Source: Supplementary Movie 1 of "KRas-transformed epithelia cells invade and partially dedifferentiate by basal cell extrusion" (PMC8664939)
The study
The authors use the transparent epidermis of living zebrafish embryos as a model of a simple epithelium. They express oncogenic KRasV12 fused to EGFP, or the control EGFP-CAAX, in scattered cells of the outer epidermal layer (the periderm) from the krt4 promoter, and follow what becomes of single cells.

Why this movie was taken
It is one of three movies cited together for the behaviour of individual periderm cells. The matching figure uses a line with Lifeact-EGFP, a marker of filamentous actin, in the periderm, with mosaic EGFP-CAAX (membrane) or EGFP-KRasV12, so actin and the expressed protein would both be green. The caption gives only the movie number; whether this embryo carries the control or KRasV12 is not stated. Single panel, green on black, no printed clock or scale bar. The methods give confocal time-lapse of anaesthetised embryos at 28 °C, one time point every 3 to 7 min; the exact interval here is unknown.

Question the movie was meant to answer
What happens over time to individual cells in this layer, to their neighbours, and to the green signal at their borders?

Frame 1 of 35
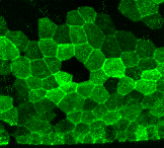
The periderm is the outermost sheet of the zebrafish embryo's two-layered early epidermis: flat polygonal cells joined by tight and adherens junctions, with cortical actin bracing each border, that seal the animal from the water. In fish and other epithelia, such sheets stay intact as cells divide or are lost, because neighbours share tension through these junctions and close over a leaving cell. The experiment asks whether single cells stay, change shape or leave, and whether that depends on KRasV12, which can alter actin, contractility and adhesion. This embryo could carry either KRasV12 or the control.

At the start the sheet looks intact and quiet. Cells meet along mostly straight borders at three-way corners, as expected when tension is roughly balanced, and none is clearly rounding up or constricting. Borders outshine cell faces, fitting cortical actin, membrane-bound protein or both, which share one signal; two abutting membranes would also add up there. The fine texture on some faces is probably actin-rich microridges, typical of periderm. Brightness differs sharply between neighbours, so expression is uneven, and the dark cell-shaped gaps are more likely non-expressing cells than holes, since the surrounding cells show no wound-like actin ring. Several cells are small and bright, but one frame cannot say whether they are shrinking.

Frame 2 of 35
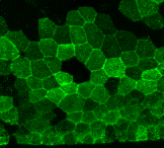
The periderm holds its arrangement over this interval: the cells I can follow keep the same neighbours, corners and approximate outlines, and none divides, rounds up or leaves. Tension across the junctions therefore still looks close to balanced, with any junction turnover too slow or too even to shift a border in one step. The small bright cells have not measurably shrunk, so nothing yet suggests they are being squeezed out.

The large unlabelled gap in the middle of the sheet also keeps its angular outline, and no bright actin cable forms along its edge. Epithelial wounds often begin to contract within minutes, so this modestly strengthens the reading that non-expressing cells fill it, though one interval cannot settle the point. The whole sheet dims by about a fifth in this one step, while borders keep their contrast against cell faces, so the drop more likely reflects bleaching or a change in imaging than actin loss in particular cells.

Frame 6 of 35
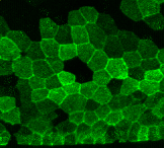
The periderm remains mechanically stable over these four intervals, about 12 to 28 minutes if the published timing applies. Cells keep their neighbours and three-way corners while the whole sheet shifts together, which fits movement of the embryo rather than cells crawling past one another. No cell I can follow divides or leaves, and the small bright cells keep their size.

Two places change locally. In the bright hexagonal cell right of the central gap, signal along its lower side becomes concentrated in one corner, beside a dark neighbour, while the outline barely changes. This could be actin gathering at a corner under tension, membrane-bound protein collecting there, or a fold or tilt of the surface. It is not evidence of extrusion, because the cell's face has not constricted.

Farther down, beyond the hexagonal cell's darkest neighbour, two dim cells show sharpening internal lines: one straight, the other three-armed. They could be borders of faint cells lying above or below, or cortical actin; the shared signal cannot separate these.

The central gap neither closes nor gains an actin cable, further favouring unlabelled cells over a wound.

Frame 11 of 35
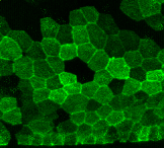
The periderm keeps its architecture through five more intervals. The cells I can follow hold their neighbours and corners while the whole sheet drifts slightly, and none divides or rounds up. The small bright cells beside the central gap keep their face area, so neighbours are not squeezing them out. The gap also keeps its angular outline and gains no actin cable.

In the bright hexagonal cell, most of the extra corner signal is gone one frame later and does not build up again. It was probably a brief redistribution of cortical actin or membrane, or a change in surface tilt, rather than the start of constriction. A few bright points now sit on its upper border, but a single frame cannot distinguish small protrusions from a passing fluctuation.

The internal lines in the two dim cells farther down are now at their clearest, and they stay in place. A cell being squeezed out should draw its borders inward, so this looks more like overlapping borders than constriction.

So far, uneven expression has not produced visibly different cell fates.

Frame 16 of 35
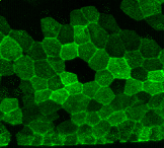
The periderm still holds together with its arrangement unchanged. Cells keep their neighbours and corners, and the small bright cells beside the central gap keep their face area, so I see no constriction or division. The gap stays open and angular without an actin cable, as expected if unlabelled cells fill it. The lines inside the two dim cells farther down persist in place.

The bright hexagonal cell has lost the points on its upper border and most of the extra signal at its lower corner, so both were probably short-lived fluctuations of cortical actin or membrane. Its face is now roughly a tenth larger than at the start, the opposite of constriction, which could mean slow stretching or a turn of the surface toward the viewer.

The one new feature is in the rectangular bright cell above the gap. Its upper right corner flickered brighter earlier in this interval, and in the latest frame signal strengthens there around a small dark notch against the larger, dimmer neighbour, while the cell keeps roughly its full face. This could be local actin gathering and pulling on the junction, or a fold in the surface. Whether it persists, and whether the cell then constricts, must decide.

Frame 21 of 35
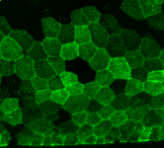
Two dim cells in the lower sheet begin to lose the lines that crossed them. The straight line in one has nearly gone by the end of the interval, the three-armed line in the other is weakening, and both fade in place without drawing inward. A border running between the two lines becomes clear, as though two cells were emerging from beneath faint overlapping ones. Loss of a faint layer, by focus, bleaching or detachment of a cell remnant, would fit. Neighbours meeting beneath or above a cell that is leaving would also put a new border there, so extrusion is not excluded.

Elsewhere the sheet absorbs its disturbances. In the rectangular cell above the central gap, the dark notch and its bright signal are gone one frame later and the border is straight again, so this was a brief actin pull or a surface fold, not the start of extrusion.

Fine, roughly parallel lines are clearer on the bright hexagonal cell and the rectangular one. They are probably microridges, which krt4-driven Lifeact labels and which constantly bend, merge and break in larvae (PMC4309568).

The gap still neither closes nor gains an actin cable.

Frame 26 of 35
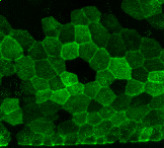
The two dim cells in the lower sheet complete their change. The last traces of the internal lines fade, leaving two simple polygons that share one clear border, and the darker of the two loses about a third of its earlier brightness relative to the sheet. Its outer outline persists, and no face shrinks to a point. This favours loss of faint overlapping material over division or constriction, although a cell leaving the sheet remains possible.

Elsewhere followed cells keep their neighbours, corners and full faces. If the published timing applies, this has lasted about 75 to 175 minutes. In laser-damaged zebrafish enveloping layer, the ring that expels a cell starts contracting about two minutes after damage (PMC5665469), so the small bright cells are probably stable members of the sheet.

Activity also remains within cells. The bright hexagonal cell briefly gains signal at its left corner without moving the junction, and the speckled texture of the bright cell at the far right rearranges. Remodelling of actin-rich microridges could explain this, but focus changes could too.

The central gap remains angular, with no actin cable. None of this reveals whether the cells carry KRasV12 or the control.

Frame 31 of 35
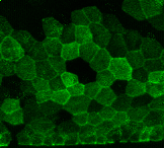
The periderm keeps its cell arrangement through another five intervals, so adhesion and tension still hold neighbours in place. No followed cell divides or constricts, and the central gap remains angular and open, without an actin cable. The two dim cells in the lower sheet stay as single polygons, and a dim wedge that indented the chevron-shaped gap in the lower left of the sheet has faded back, so that gap looks more filled out.

In the bright hexagonal cell, signal gathers near the upper border in one frame, then spreads out again. That side of the sheet jolts and returns in the same frame, so movement during the scan is the likeliest cause.

In the latest frame, the large cell at the far left abruptly becomes patchy inside a distinct rim. The rectangular bright cell above the gap has brightened along its right side over a few frames, and the small cell at the gap's lower left already carried strong signal along its lower side. Their faces are not clearly smaller. Because these changes did not start together, separate remodelling of cortical actin or microridges is a better guess than one shared tilt, though focus could contribute.

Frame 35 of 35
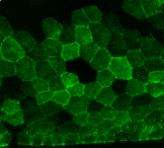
The periderm ends the movie as an intact sheet. Over 34 intervals, about 1.7 to 4 hours at the published timing, the cells I can follow keep their neighbours and corners, and I saw no division, neighbour exchange or cell constricting to a point. Junctional adhesion and balanced tension probably maintain this order. The one unsettled site is the pair of dim cells in the lower sheet, where lost internal lines could mean a cell departed or only that faint overlapping borders disappeared. The central gap never narrows or gains an actin cable, so unlabelled cells most likely fill it. The bright hexagonal cell ends about 15 to 20% larger than it began.

The patches do not lead to constriction. The large far-left cell stays uneven for several frames before smoothing, while the small cell by the gap keeps strong signal along its lower side to the end. Separate remodelling of cortical actin or microridges therefore remains plausible, though focus changes could contribute.

Such stability would suit control cells, but KRasV12 cells that simply remained in the layer could look the same, so the movie alone cannot identify the construct.

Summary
The periderm is a sealing sheet whose cells are held together by junctions and cortical actin, so one cell's change in shape or tension must be absorbed by its neighbours. At the published rate, the movie spans about 1.7 to 4 hours. Nearly all cells that can be followed kept their neighbours, and none divided or constricted to a point. The central gap stayed angular without an actin cable and widened slightly, so unlabelled cells probably fill it.

The main lasting local change was in two dim cells of the lower sheet. A straight line crossed one and a three-armed line crossed the other, clearest around frames 7 to 15. Both faded in place from about frame 18 to 26 (about 50–175 min), while a single border between the two cells became clear and the darker cell lost almost half its relative brightness by the end.

Other activity was brief. Signal concentrated at one corner of the bright hexagonal cell (frames 4–6), a notch appeared in the rectangular cell above the gap (frame 16, 45–105 min), and patches appeared in the far-left cell (frames 31–34). None led to constriction. The hexagonal cell's face enlarged by about 15 to 20%, more than half of it by frame 16, and several neighbours enlarged by about a tenth; the small bright cells beside the gap barely changed.

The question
The movie answers this partly. Individual cells mostly remain in the layer, and their neighbours keep contact (compare frames 1, 6, 16, 26 and 35). The paper's next two movies show what leaving looks like: a cell shrinks to a bright ball or knot and its neighbours converge on one point. Nothing like that is seen here. The dim pair is the exception that cannot be settled. Border signal varies briefly at single corners and edges. Overall signal falls by nearly 40%, a fifth of it in the first step, but border contrast holds, apart from late blurring in the lower rows after about frame 28; this suggests bleaching and focus rather than loss of junctional actin. The movie cannot show whether actin or membrane-bound protein changed, because they share one signal, nor whether KRasV12 alters cell fate, because the construct is unstated.

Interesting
1. Lines inside two dim cells fade in place and a border appears between them (frames 9, 21, 26). Faint cells lying above or below may have been lost from view, or a cell may have left while its neighbours met along a new border. A dim wedge that fades from a gap in the lower left favours loss of faint overlapping material. Confidence in the change is high, in its cause low. Test with 3D stacks, a nuclear marker and separate markers for periderm and basal cells.

2. The hexagonal cell and several neighbours enlarge while the small bright cells do not. The cortex could be relaxing or the sheet stretching; cells at the far left also drift less than the rest. Embryo rotation could mimic this. Confidence in the enlargement is moderate, in its cause low. Measure cell areas on the curved surface in 3D, then compare recoil after laser cuts.

3. Signal patches arise and fade at different times in different cells, and one (frame 28) coincides with a jolt of the sheet. The rest could be brief actomyosin contractions, microridge remodelling or surface folds. Microridges on larval periderm shift within minutes (PMC4309568), and the fine parallel lines on bright faces (frames 26 and 35) are probably microridges. Confidence is low to moderate. Image myosin and a separately coloured membrane marker every few seconds, with and without a myosin inhibitor.

